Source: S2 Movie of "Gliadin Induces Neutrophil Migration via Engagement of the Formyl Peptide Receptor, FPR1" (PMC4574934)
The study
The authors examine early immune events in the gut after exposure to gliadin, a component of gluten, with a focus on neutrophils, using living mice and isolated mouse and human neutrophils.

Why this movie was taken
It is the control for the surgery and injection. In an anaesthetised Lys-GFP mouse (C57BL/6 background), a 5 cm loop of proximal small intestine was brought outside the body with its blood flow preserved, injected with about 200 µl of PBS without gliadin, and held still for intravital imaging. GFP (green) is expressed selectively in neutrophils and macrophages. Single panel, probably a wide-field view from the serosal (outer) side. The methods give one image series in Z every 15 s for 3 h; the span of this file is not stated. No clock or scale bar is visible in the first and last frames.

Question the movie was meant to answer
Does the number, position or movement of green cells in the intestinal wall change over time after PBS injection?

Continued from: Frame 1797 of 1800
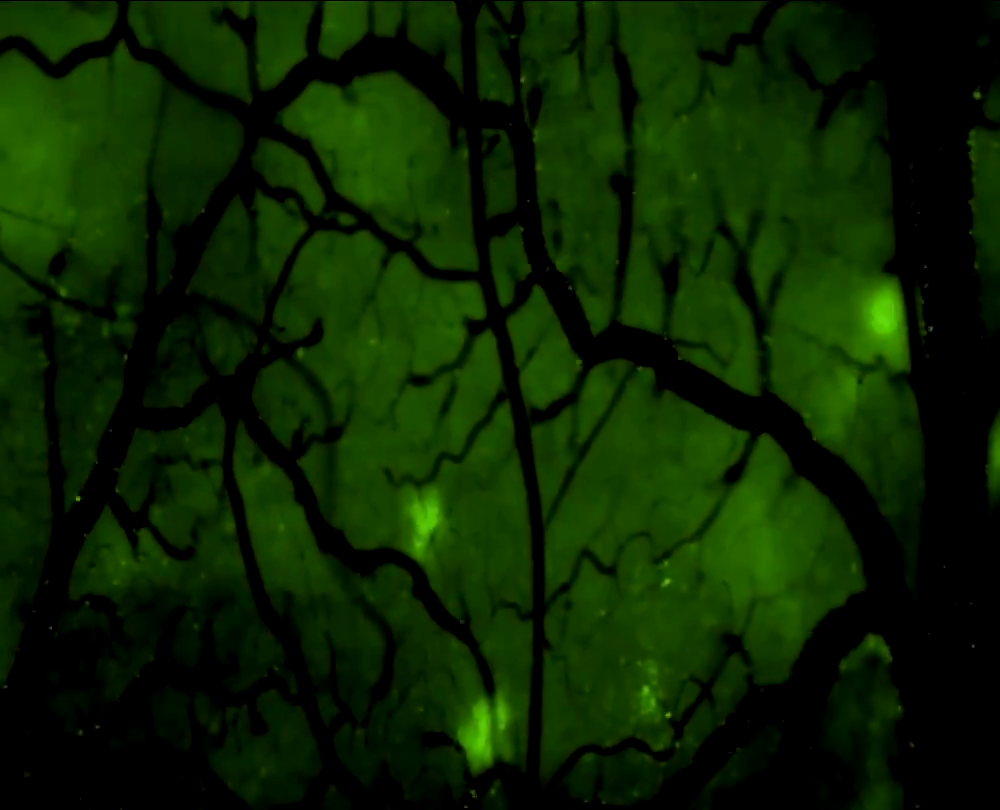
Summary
The intestinal wall carries a network of blood-filled vessels in which Lys-GFP marks neutrophils and macrophages. With no visible clock, times are frame numbers. After PBS, leukocytes rolled throughout much of the movie, but no growing myeloid cuffs formed around vessels.

Points rolled one way along small vessels toward larger ones at about eight pixels per frame, clearest whenever the edge layer was sharp (from 377, 733 and 1095). One held cell let go near 478; others paused on the forked vessel and at large-vessel walls. Slower cells crept along the large far-side vessel's inner margin, toward the arch until about 1475 and away from it afterwards. One cell crawled around the central side branch from about 840 to the end.

Focus drifted slowly and was reset abruptly, most clearly near 375, 733 and 1095. The wall jerked about 60 times, springing back within a few frames, as brief contractions or breaths might do. The far-corner vessel emptied of red cells by 845, refilled briefly with some jerks, and filled lastingly from 1411.

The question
Position and movement do change: cells roll, stop briefly, creep along vessel walls and, in one well-followed case, migrate. Rolling is therefore not specific to gliadin; surgery, exposure or stretching may induce it here. Number is harder. More points are resolvable late than at frame 1, but they appear with refocusing and as the tissue glow dims. Between 737 and the end, at similar focus near the free edge, the compact spot and the lower patch's points keep their places without clear growth. The group beside the thin far-side vessel was already as bright in the early frames. In the paper's gliadin movie, by contrast, bright strings and clusters form beside small vessels. Modest recruitment cannot be excluded here, and GFP cannot separate neutrophils from macrophages.

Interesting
1. The far-corner vessel and the straight far-side vessel refilled with red cells together at 1411–1432, and slow wall cells changed direction by about 1486. This could mean that flow was rerouted or reversed, through vascular tone or pressure. Confidence is high for the refilling, low for flow reversal. Labelled plasma and red cells, imaged fast, with and without a smooth-muscle relaxant, would test it.

2. One cell crosses the central side branch, circles its tip and crosses again by 1780. It could be a patrolling neutrophil or a motile macrophage. Confidence is high for one moving cell, low for its identity and for whether it lies inside the vessel. Ly6G and F4/80 labelling with a vessel-wall stain in Z-stacks would test it.

3. The diffuse glow falls by more than half, most strongly in the wall around the lower vascular branch, while the broad bright patches lose much less. Bleaching, tilt, shifting contents and the abrupt refocusing could contribute, and a display cut-off may exaggerate it and widen the dark vessels. Confidence is high that it dims, low about why. Reference fluorescence, full Z-stacks and a red-cell absorption channel would separate these.

